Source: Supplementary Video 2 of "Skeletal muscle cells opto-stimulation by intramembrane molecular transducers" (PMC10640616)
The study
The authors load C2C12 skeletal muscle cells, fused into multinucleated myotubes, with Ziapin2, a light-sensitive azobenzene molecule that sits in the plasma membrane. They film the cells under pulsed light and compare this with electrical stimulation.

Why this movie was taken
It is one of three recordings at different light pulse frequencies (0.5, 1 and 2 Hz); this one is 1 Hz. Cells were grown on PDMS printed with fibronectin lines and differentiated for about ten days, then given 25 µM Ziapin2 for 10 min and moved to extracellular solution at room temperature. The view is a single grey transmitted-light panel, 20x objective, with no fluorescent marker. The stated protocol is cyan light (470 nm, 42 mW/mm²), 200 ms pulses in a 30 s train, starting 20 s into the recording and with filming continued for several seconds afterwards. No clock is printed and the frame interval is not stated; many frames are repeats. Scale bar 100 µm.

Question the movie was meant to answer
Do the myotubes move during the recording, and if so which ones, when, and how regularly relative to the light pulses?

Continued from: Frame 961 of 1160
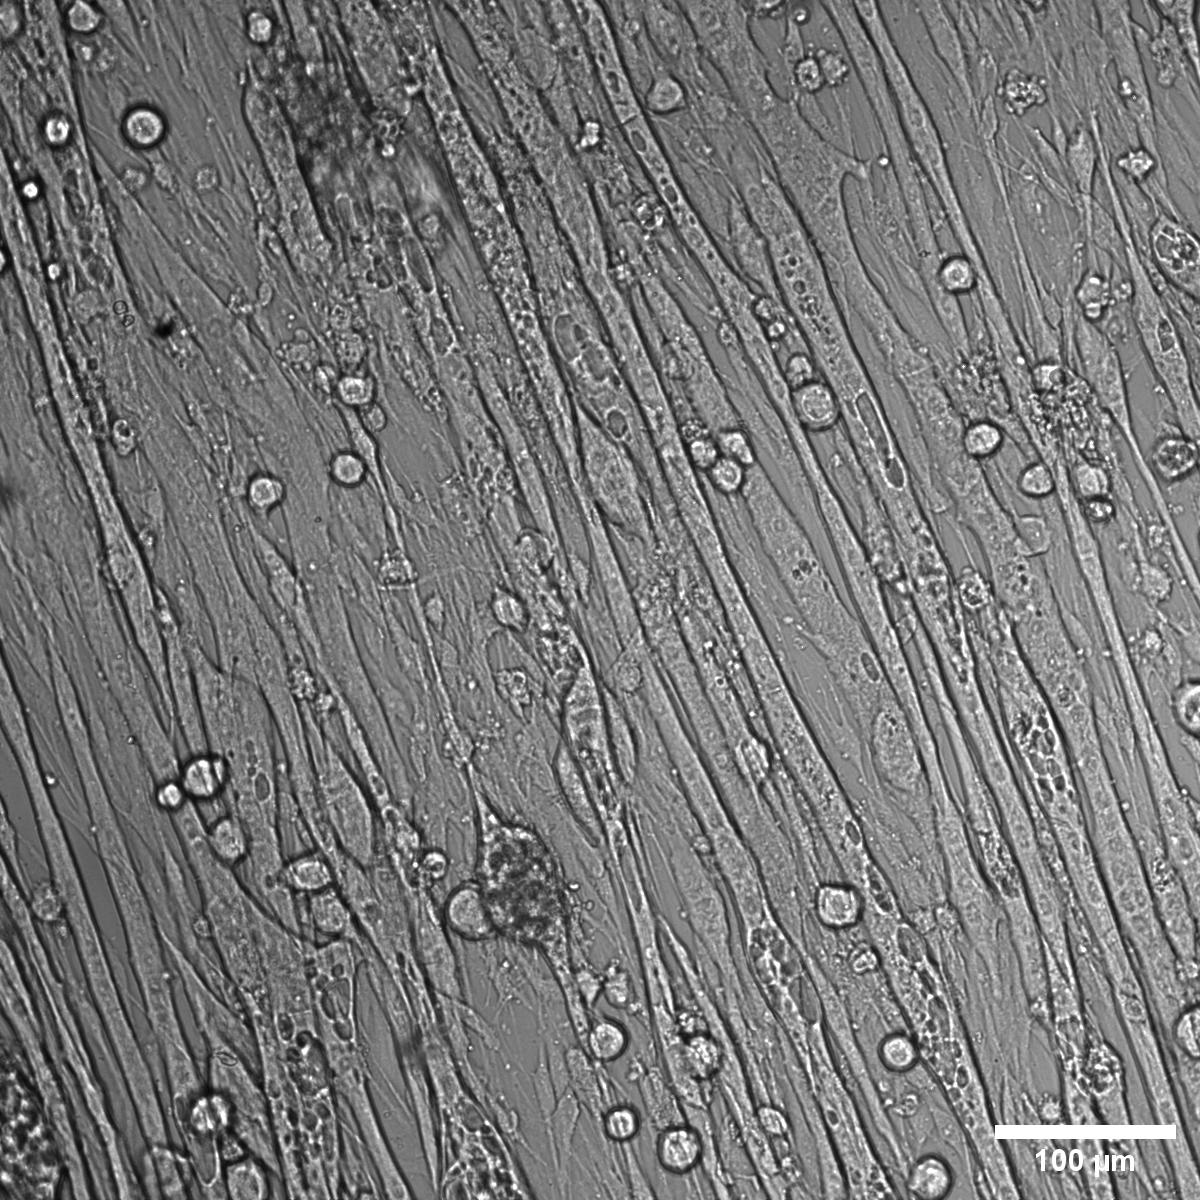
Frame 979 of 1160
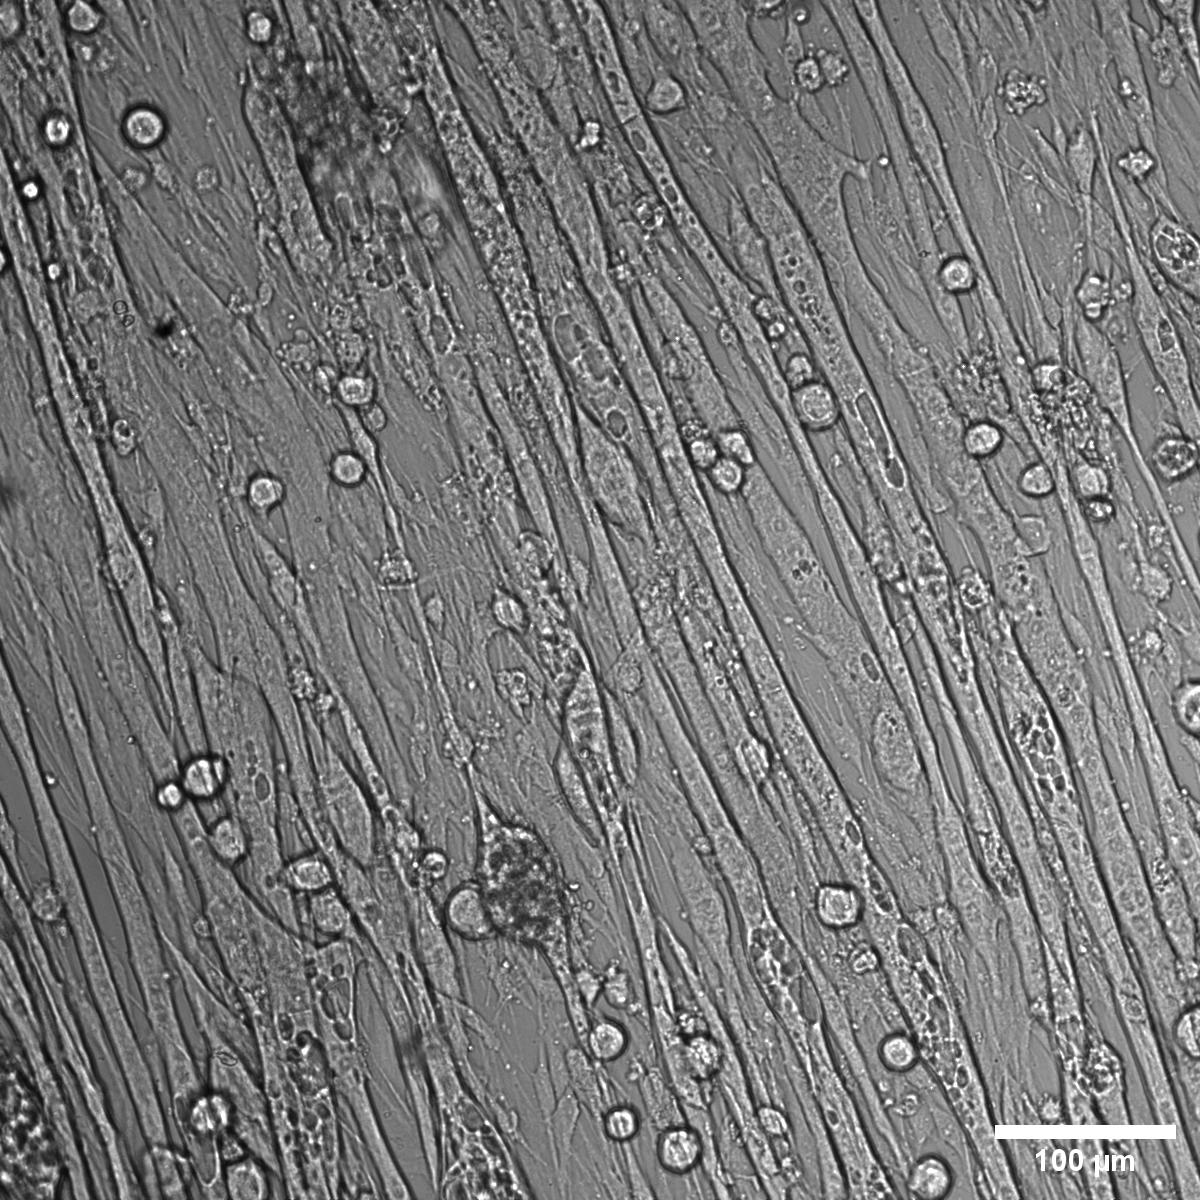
The two myotubes complete this beat one after the other. The fibre beneath the upper granular cluster is already mostly relaxed by frame 963 to 965. Over the same frames its vacuole-packed neighbour reaches full contraction, about 2 µm of travel, and it is back near rest by about frame 971. Each twitch lasts roughly 0.3 s, which suggests that calcium falls and cross-bridges detach promptly in both.

No further pulse brightens the field when the next would be due, near frame 976, and the first fibre makes no new twitch by frame 979. The light train and the rhythm therefore seem to stop together, close to 50 s if the recording lasts about a minute. The late-responding neighbour would not be expected to move until a few frames after 979, so its silence is not yet informative.

Relaxation is not complete. The first fibre still rests about 2.4 µm shorter than before the light, over a stretch of about 190 µm, and it re-extends only very slowly after the quick phase. The distant fibres and clustered round cells remain still.

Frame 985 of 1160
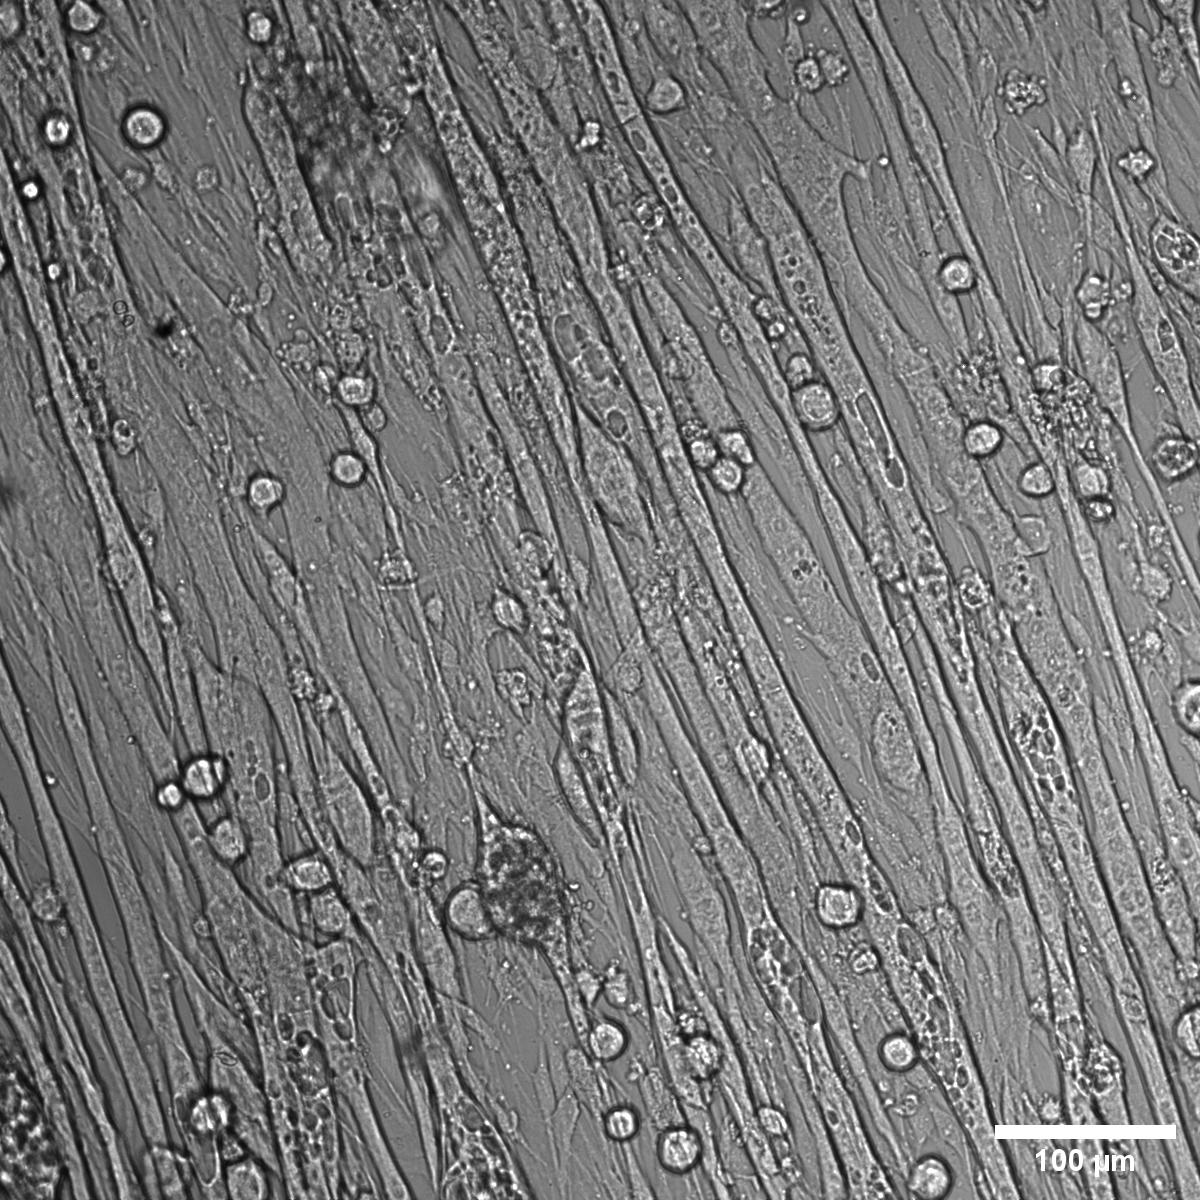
Both active myotubes stay relaxed, and the beat expected from each has now been missed. The fibre beneath the upper granular cluster was due near frame 978 and its slower, vacuole-packed neighbour near frame 982. Neither moves by frame 985, and no pulse has brightened the field since the one that drove the last contraction.

If the recording lasts about a minute, this is near 51 s, just after the stated end of the train. Without further photoisomerization of Ziapin2, the membrane probably no longer reaches the threshold for calcium release. That light and twitching end within the same cycle makes a spontaneous rhythm pausing by chance unlikely.

The fibres are not back at their original length. Their contents are still drifting outward by hundredths of a micrometre, a slow recovery quite unlike the fast relaxation after each twitch. The elongated vacuole-bearing fibre and its neighbours stay still.

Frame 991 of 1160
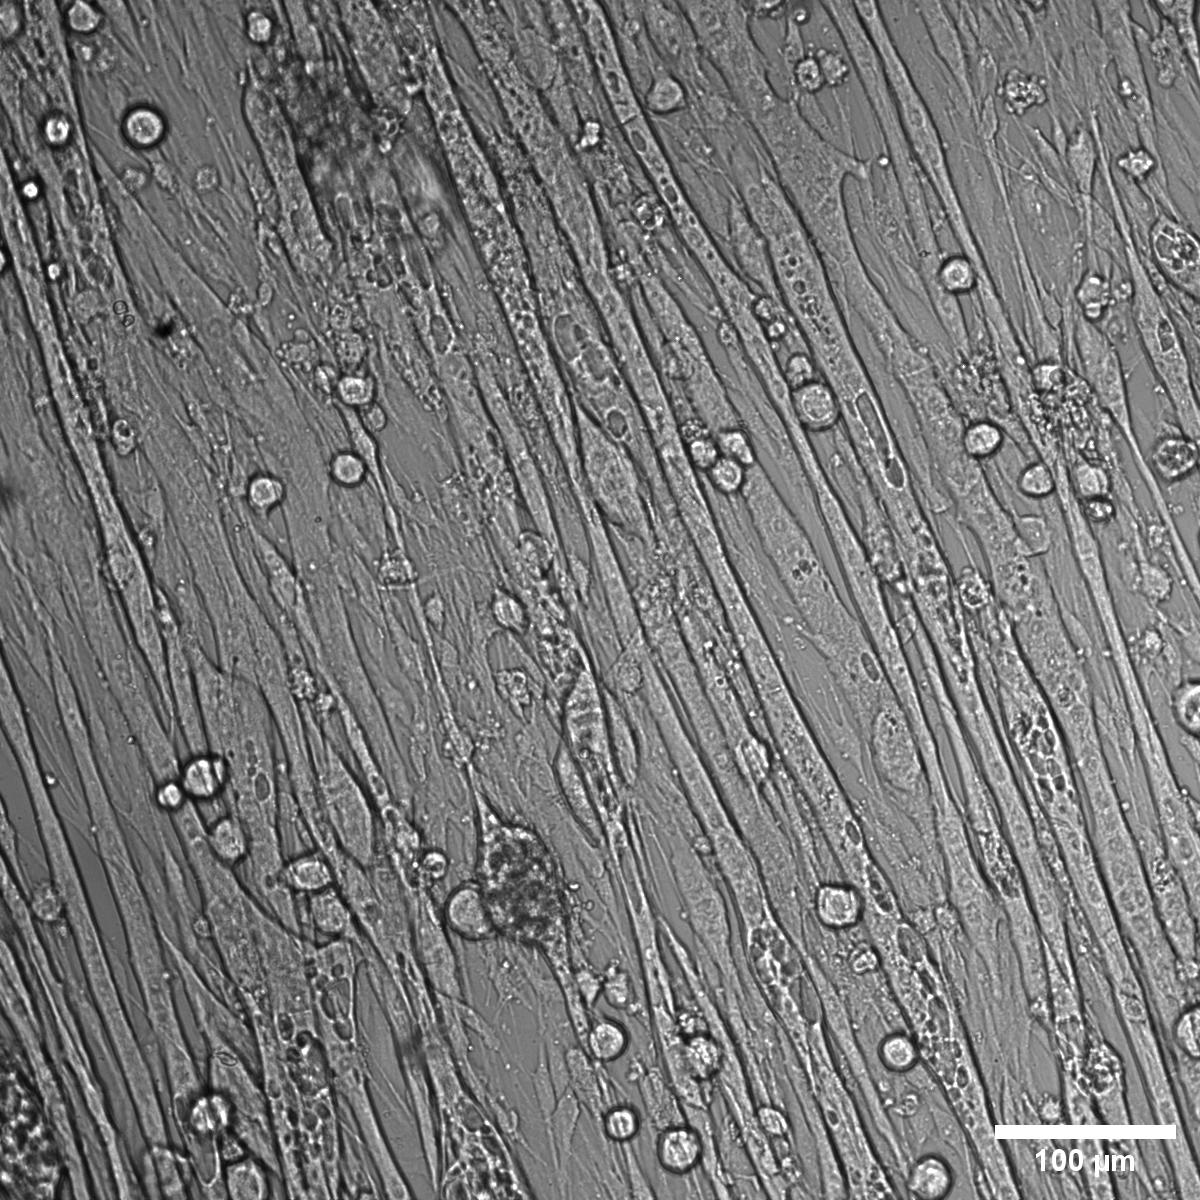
The active myotubes remain relaxed, and no twitch appears by frame 991 in the fibre beneath the upper granular cluster or in its neighbour. This is 32 frames after the last onset near frame 959, or about 1.7 s if the recording lasts about a minute, with no pulse brightening the field since. A beat that was merely late is no longer a good explanation.

The vacuolated fibres farther down the sheet keep their shape and spacing, so nothing there amounts to a contraction. The silence fits fibres that need a light pulse to reach threshold. Detachment is an unlikely reason for stopping, because the fibres hold together and relaxed promptly after the final beat.

A small shortening persists, about 2.3 µm over 190 µm of the first fibre, and is easing slowly. If residual calcium holds it, the calcium must lie below the level that produces a twitch. Passive slip or rearrangement of the fibre's attachments could leave the same offset without any active tension.

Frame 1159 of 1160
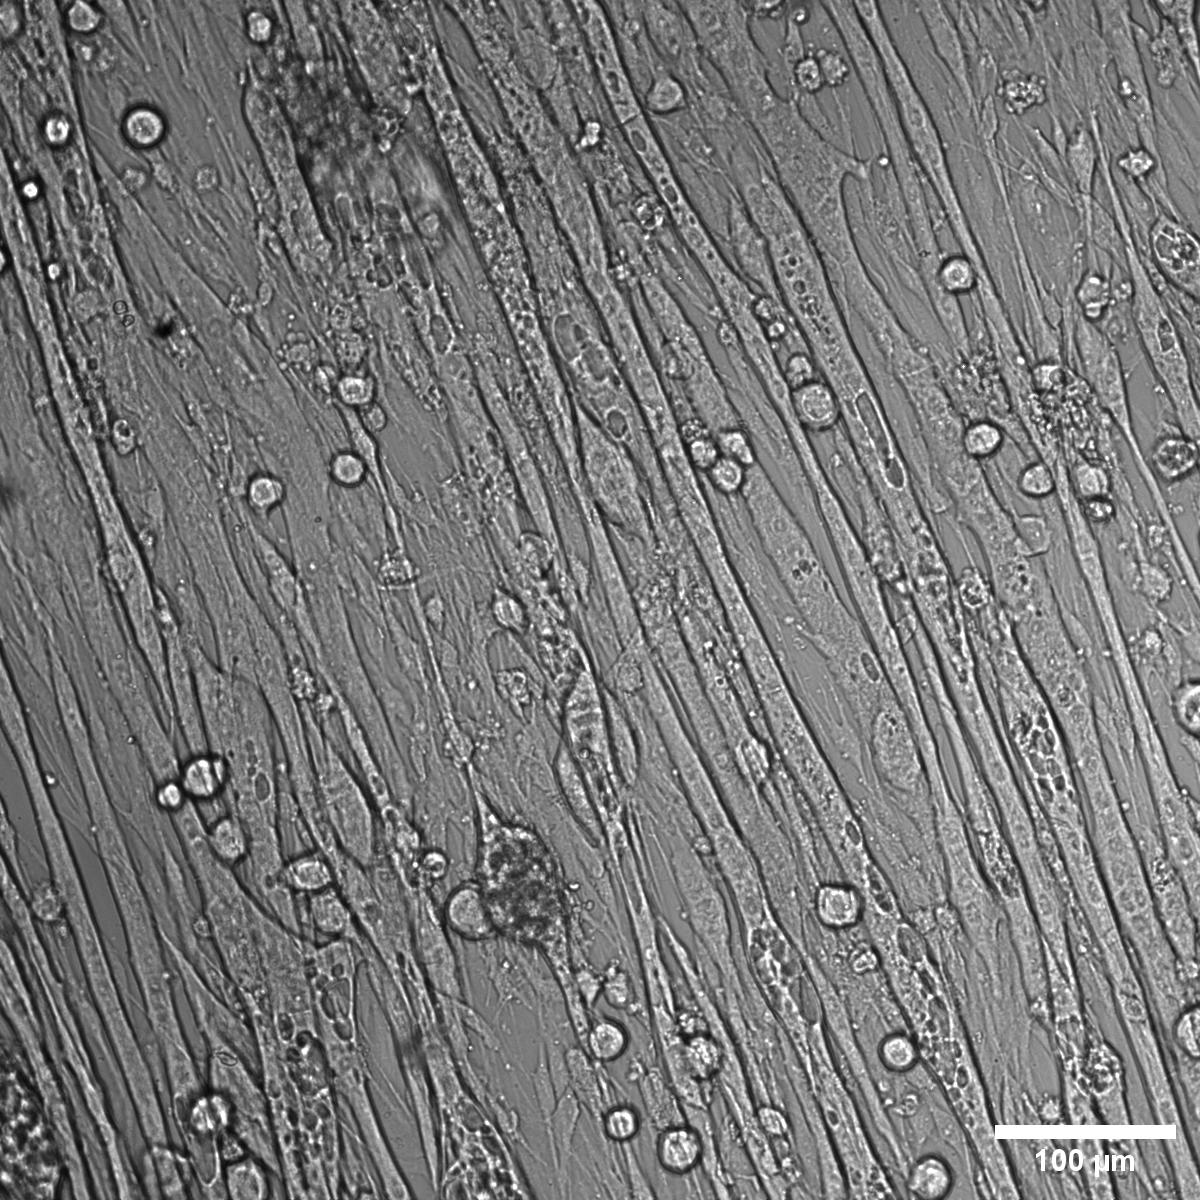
The myotubes end the recording at rest. No twitch appears in either active fibre between frames 991 and 1159, and no further pulse brightens the field. The vacuole-bearing fibres and the three clustered round cells farther away also hold position. If the recording lasts about a minute, this is near 60 s, so these fibres have been silent for roughly 10 s, against about one beat per second while the light was pulsing.

Quiet before the train, one twitch of each fibre per pulse within it and quiet afterwards make light pacing the best reading, probably through Ziapin2-driven depolarization and calcium release. Dye-free illuminated cells would be needed to exclude a direct light or heating effect.

The fibres have not fully regained their starting length. In the fibre beneath the granular cluster the shortening eases from about 2.3 to 1.9 µm over a stretch of about 190 µm, so only about a fifth is recovered in this interval. This slow recovery suits viscoelastic creep or slipped attachments at least as well as lingering calcium. There is no visible detachment, and only another pulse could show whether the fibres remain excitable. Small lobed cells continue to change outline, at about the pace seen before the light, so this is unlikely to be a response to it.

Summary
In these fused C2C12 myotubes, depolarization should release calcium from the sarcoplasmic reticulum, let myosin pull on actin, and end when SERCA clears the calcium. The followed fibres are still from frame 1 to about frame 402, apart from brief whole-field jolts. Thirty slight, field-wide brightenings of about 0.2 s then occur every 19.1 frames, from about frame 402 to frame 959. They also cover still cells, so they are probably the cyan pulses reaching the camera. At 1 Hz they give 19.1 frames per second, a start near 21 s and an end near 50 s. Two long neighbouring myotubes twitch after every pulse. The fibre beneath the upper granular cluster starts about 0.1 s after light onset; its vacuole-packed neighbour starts about 0.25 s after onset, just after the light goes off. Each fibre's contents converge on a point along its length by up to about 3 µm from each side, and most of each twitch is over in about 0.3 s. The fibres do not re-extend completely: a shortening of about 1% builds up during the train and is only partly recovered 10 s later. Ziapin2 isomerization, followed by depolarization and calcium release, is the probable trigger, but neither voltage nor calcium was recorded.

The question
Yes, some move. Two myotubes running several hundred micrometres down the sheet, beneath and beside the upper granular cluster, contract and tow adjacent strands. Most of the field, including distant fibres and the three clustered round cells, shows no movement locked to the pulses. The first contraction is visible by frame 405 and the last by frame 959, with the neighbour following to about frame 971. There are 30 beats for 30 pulses in each fibre, with none missed, none before the train and none after it. The order of the two fibres is the same from first beat to last. In the companion recordings the rhythm changes with the pulse rate: 15 pulses and 15 beats at 0.5 Hz, and faster twitching at 2 Hz, where one fibre follows each of 60 pulses and another moves at about every second one. This makes a chance match with spontaneous beating very unlikely. Timing, location and regularity are answered. Cause is only partly answered, because no dye-free illuminated control is shown; in cardiomyocytes, vehicle-treated cells gave no light-dependent voltage change (PMC9984557).

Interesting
First, the two fibres answer the same pulse about 0.15 s apart, one during the light and the other just after it ends. They are probably not electrically coupled. One may fire on the depolarization during illumination and the other at light-off; in cardiomyocytes, return to the trans form after light has been proposed to reopen stretch-activated channels (PMC11600573). Slow arrival at threshold could give the same delay. I am confident of the lag, not its cause. Varying pulse length would test it: an off-response should move with the end of the pulse.

Second, twitch size stays nearly constant while resting length creeps shorter. In the first fibre the residual is about 2.4 µm over 190 µm, most of it gained in the first half of the train, with about a fifth recovered by the end. Residual calcium, lingering cross-bridges or slip of attachments could explain it. I am confident of the creep, less of the cause. Calcium imaging, and a myosin inhibitor added after the train, would separate active tension from slip.

Third, the response is local although the brightening reaches every part of the field. Silent fibres may take up less Ziapin2, sit below threshold or lack mature sarcomeres; C2C12 myotubes rarely contract robustly or have well-ordered sarcomeres under ordinary culture (PMC4650824). Electrical stimulation of the same field, then α-actinin staining and dye measurement, would test this.

Fourth, small lobed cells scattered over the sheet slowly change outline, probably by blebbing. About as many do so before the light as during and after it, so the light is an unlikely cause. Annexin V and viability dyes, with and without Ziapin2, would show whether they are dying.

